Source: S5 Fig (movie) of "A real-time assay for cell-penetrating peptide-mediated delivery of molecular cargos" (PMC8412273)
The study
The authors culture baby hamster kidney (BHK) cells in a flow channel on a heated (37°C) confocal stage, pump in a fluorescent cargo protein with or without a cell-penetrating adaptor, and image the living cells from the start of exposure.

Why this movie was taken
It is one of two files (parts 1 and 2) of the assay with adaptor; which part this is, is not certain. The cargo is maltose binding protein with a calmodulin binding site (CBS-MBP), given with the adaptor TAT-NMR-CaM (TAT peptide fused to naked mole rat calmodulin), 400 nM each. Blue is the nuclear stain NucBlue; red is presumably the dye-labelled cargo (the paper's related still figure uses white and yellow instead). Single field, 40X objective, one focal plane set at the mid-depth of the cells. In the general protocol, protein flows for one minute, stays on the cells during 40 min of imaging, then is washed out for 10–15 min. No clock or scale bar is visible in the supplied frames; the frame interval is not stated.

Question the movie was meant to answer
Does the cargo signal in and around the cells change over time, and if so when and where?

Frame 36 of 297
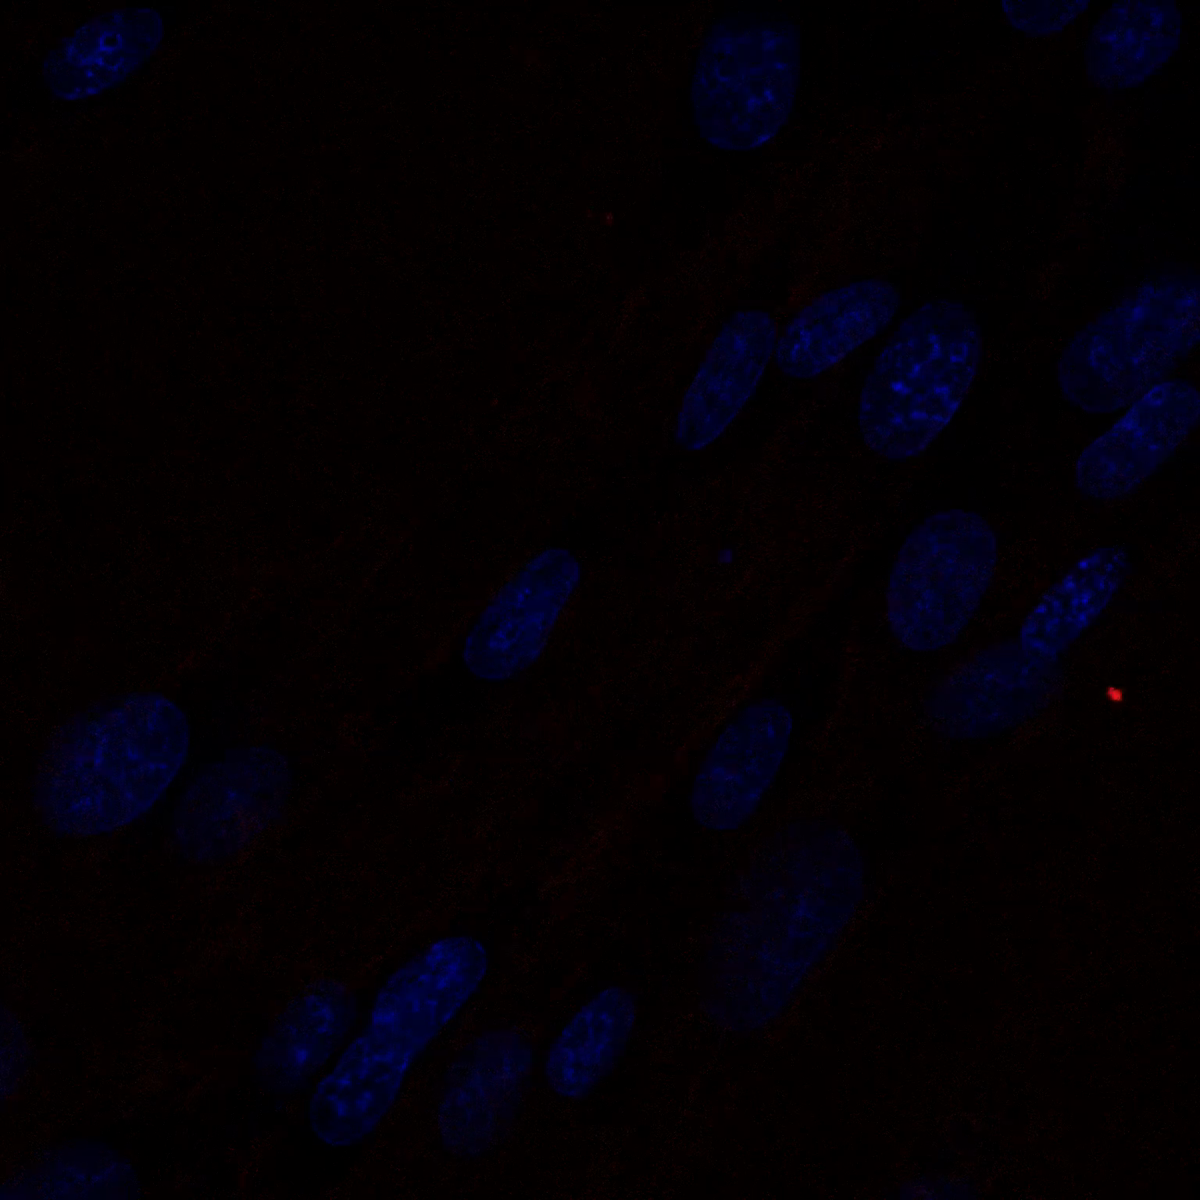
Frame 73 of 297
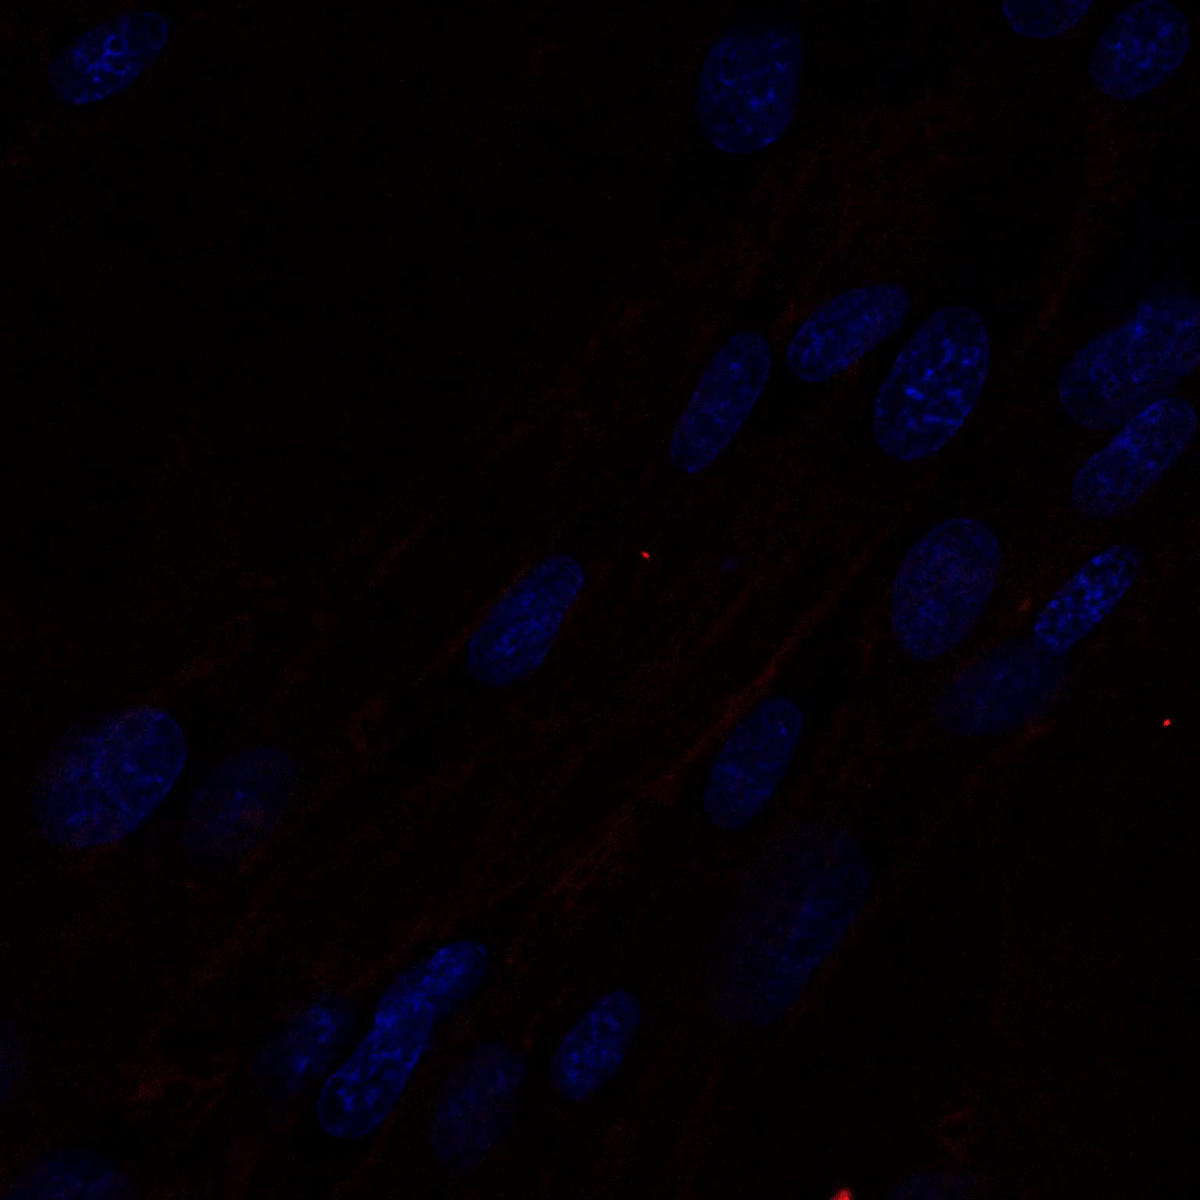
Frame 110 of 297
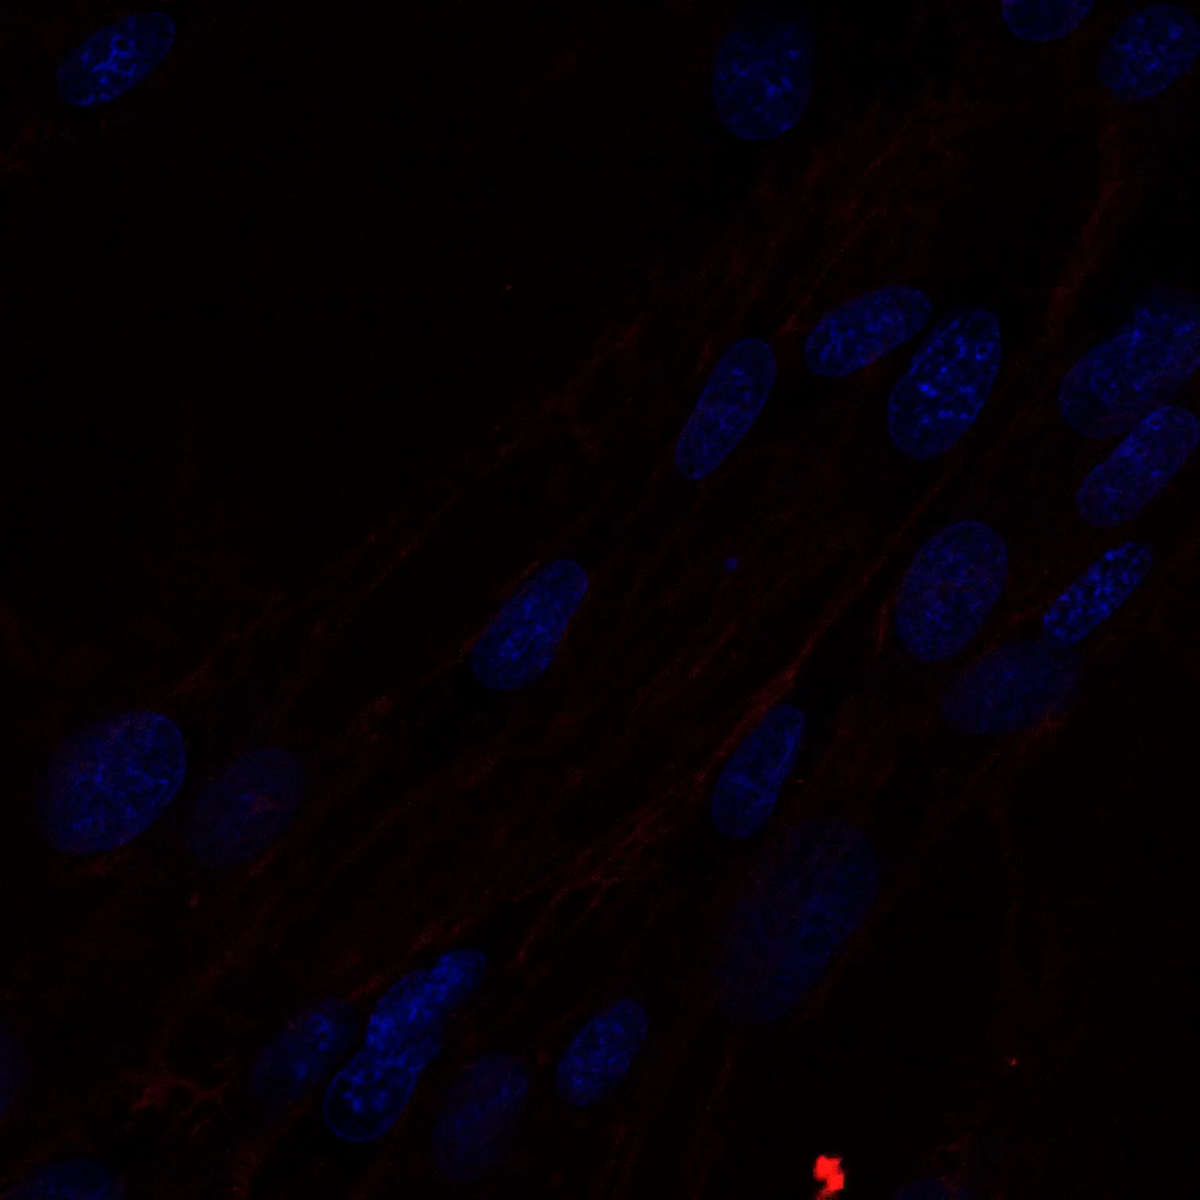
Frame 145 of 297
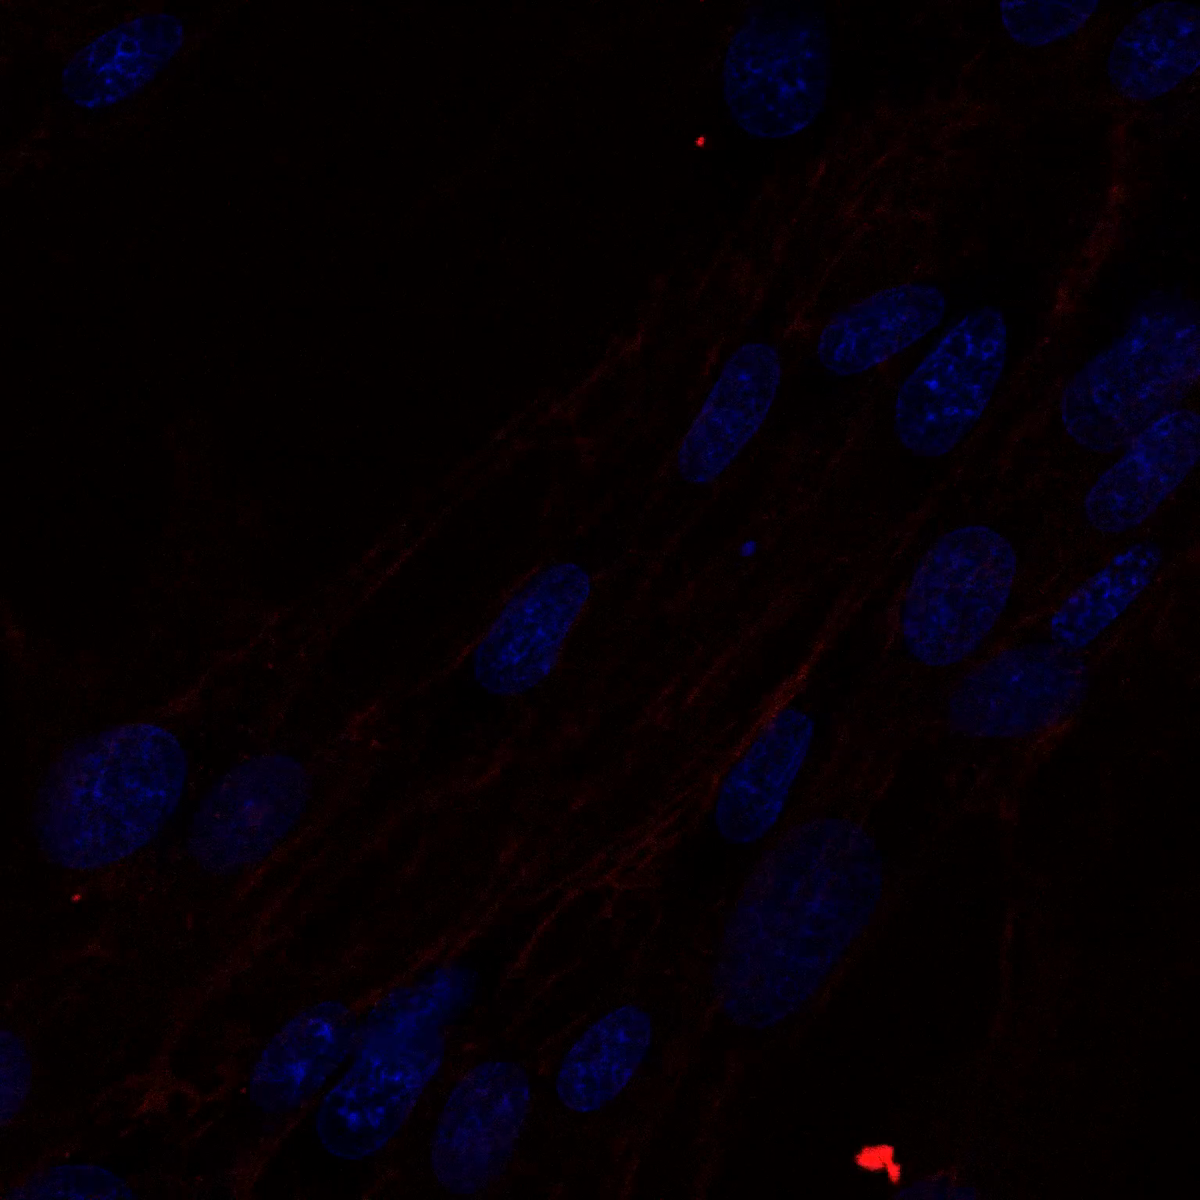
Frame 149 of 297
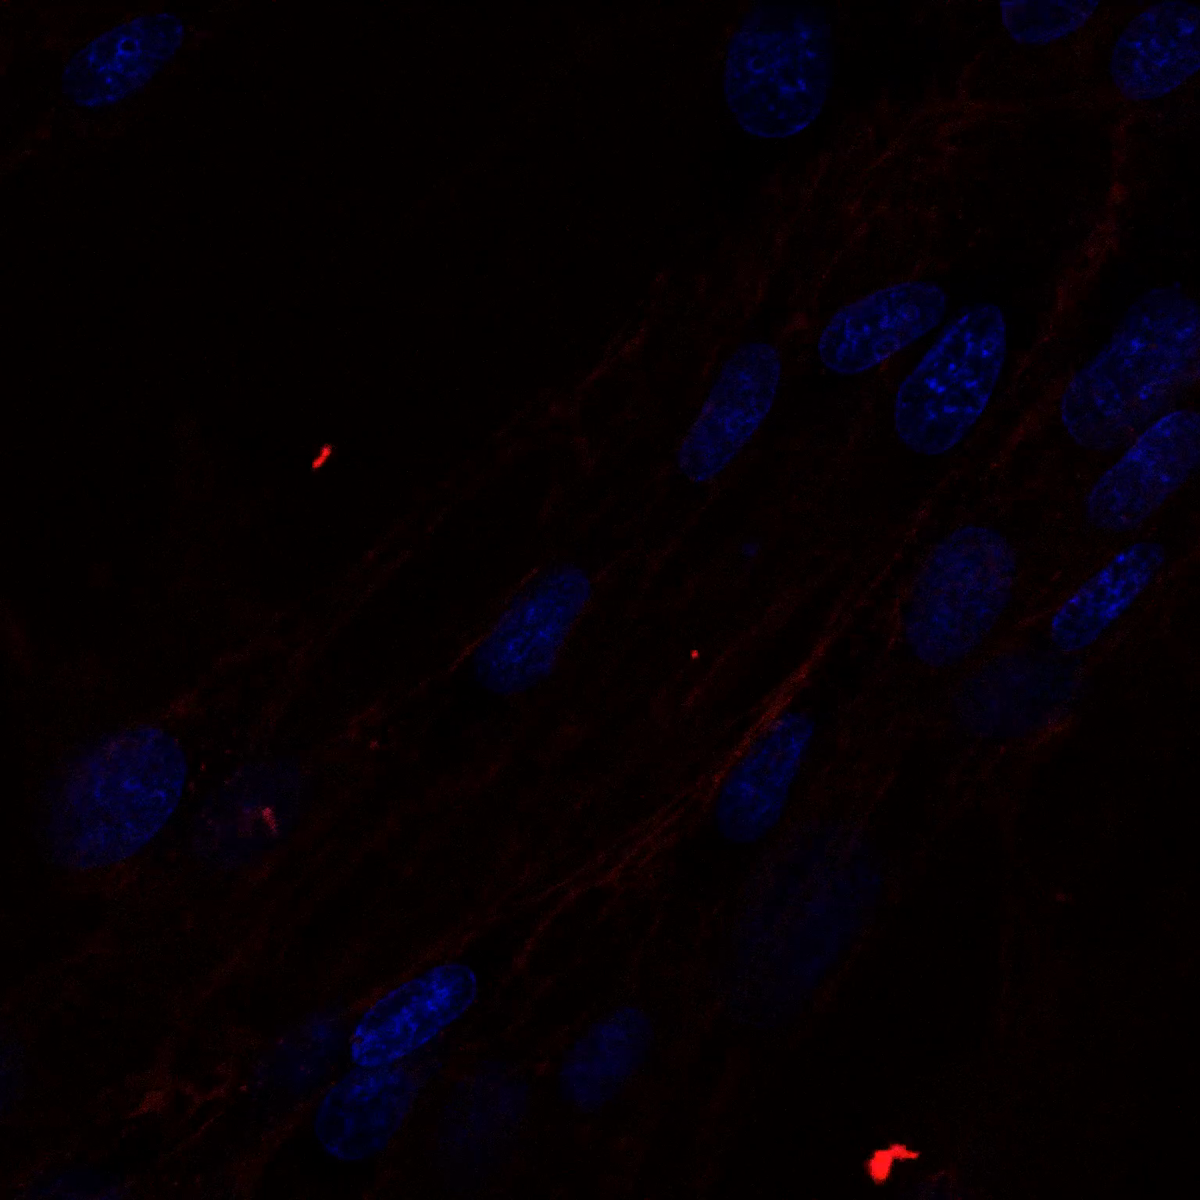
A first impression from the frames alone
Long lag between cargo binding on threads and the appearance of puncta, which rise as thread gain slows. Seen: threads rise from about frames 16-20, but held puncta appear only from about frames 121-145 and become numerous after about 190, when threads are brightening slowly. Established knowledge: endocytosis of a surface-bound ligand commonly starts within minutes. Inference: the delay could be slow internalization of a weakly mobile, matrix-held pool, a detection threshold as each vesicle loads or vesicles fuse, or slow aggregation followed by sticking. The two-stage order would matter for the assay because early total signal would report binding rather than delivery.

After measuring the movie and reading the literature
Cargo coats threads first, dots come later
In one imaged field, a protein given with a cell-penetrating adaptor lit up threads on the cell layer within minutes, while clear, lasting bright dots became common only after about half an hour; gradual uptake from the bound protein could explain this, but how long the delay is depends on how faint a dot is counted.

What cannot be shown comes first: there is one adaptor field, no surface strip, no endosome marker and no second run, so where the dots are and why they come late is untested. The lag also has no single length. Its start slides from index 48 to 159 as the counting rule tightens.

What is seen: labelled cargo in the medium reaches its plateau by about frame 28 and stays near constant. Threads across the cell band pass 10% of final near frame 33 and half near frame 99, then slow. Distinct dots that hold their place are few before frame 120 (7 of 286 tracks start by then, on bright background), and most (187 of 286) start between 180 and 260; single frames agree. With Fig 4 as a clock, about 5.8 frames per minute, dots emerge near 20-25 minutes and are common from about 33.

Is it just dimness? Late frames dimmed to earlier thread brightness and re-compressed predict 4-8 dots near the left pair at frames 107 and 137 at contrast above 8; 0.8 and 2.3 were found. At lower contrast the real counts approach or reach the prediction, partly through thread beads. So distinct dots lag, but faint early ones are not excluded.

Does it need a special step? Gradual uptake from the bound pool predicts about 2, 3.4, 5 and 7 dots at frames 107, 137, 167 and 197; 0.8, 2.3, 8.5 and 11.7 were measured. The shape is similar but steeper. One left-pair count fits with almost no delay; most other measures prefer 18-94 frames. Dots also brighten after detection, which would exaggerate delay. I favour gradual uptake at about 55%, a true extra step at 22%.

S4 continues the same field: dots climb from 99 to 203 after the medium is washed down while threads fade slightly. A bright pulse precedes this, so it is not a clean chase. The one no-adaptor field has free aggregates but neither threads nor held dots.

The paper shows this field in Fig 4 and plots only total intensity in Figs 5 and 6, reading signal at seven minutes as internal delivery. At that time the structured signal here is almost all thread-like. Membrane binding followed by vesicles within an hour is known for a heparan-sulfate-binding peptide, and the same group later described surface staining and wash-linked uptake. This is a new case of a known kind.

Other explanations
A. A true extra step of roughly 5-15 min (clustering of bound cargo, or vesicle fusion or maturation): about 22%. For: most delay fits above and the steep rise between frames 137 and 167. Against: left-pair count >8 needs little delay; the estimated delay changes with threshold (0-94 frames).
B. Detection limit only, dots in fixed proportion to threads throughout: about 12%. For: at contrast >4 and >5 real counts at frames 107-137 reach or approach the dimmed prediction; >5 whole-field count fits zero delay. Against: at >8 real counts are 0.83 against 7.5/4.75 and 2.3 against 8/4; no distinct dots by eye at frames 80-115 except one blob. The low-contrast counts are partly thread beads, proportion unknown. Untestable before about frame 77.
C. Small aggregates from the medium sticking late: about 6%. For: free aggregates increase here and in S6. Against: at most 0.4 held dots per bin at >8 in S6; dots brighten in place; dots rise in S4 after the medium falls. Adaptor-dependent sticking is not excluded.
D. Focus drift revealing a dot-bearing plane: about 5%. For: one plane, and nuclei change shape. Against: threads and nuclei stay visible; Methods state continuous Definite Focus. Focus was not measured quantitatively.

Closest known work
Nearest opened: PMC7663799 (passages): a polycationic peptide that binds heparan sulfate sits on the membrane, is mostly internalised in 15-30 min and fully within 1 h, in vesicles. Same order and similar time scale; differs in peptide, cells and use of fixed time points; it also says entry begins within a few minutes.
PMC9720253 (same group, passages opened): cell-surface staining of MBP-CBS at high complex concentration with pGFP-CaM, and 'a wave of internalization associated with the washing event'; surface retention of other complexes. Differs: another adaptor, 1 uM, no time course of two pools.
PMC8412273 (source, opened): same data, total signal only.
Search abstracts only, not opened: PMC3167814 (bound versus internalised penetratin), PMC5335923 (Tat quantum dots aggregating on the surface before translocation), PMC1779780 (TAT-streptavidin).
Left as new: only that, in this one adaptor field, thread-bound and dot-like cargo can be timed separately within the published movie.

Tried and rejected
Contrast >3 was rejected for onset: the no-adaptor movie gives up to 84 false spots per bin there from key frames. At >5 false spots are at most 1.7 per bin, so noise is not the problem; thread beads are, and they were not separated. Assuming 297 frames = 40 min was rejected after matching Fig 4. Pure detection limit was weakened at contrast >8 only, not rejected at lower contrast. Using the S4 pulse as a surface quench was rejected: the medium brightens to 44.6 and Methods describe only a wash; probably cargo left in the tubing (inference), so S4 is not a clean chase. Checks returned no output and were rerun as checks. Re-compression settings are guesses at the original: at frame 197 they undercount real dots (9.5/8 against 11.7), so the dimmed predictions are more likely low than high.

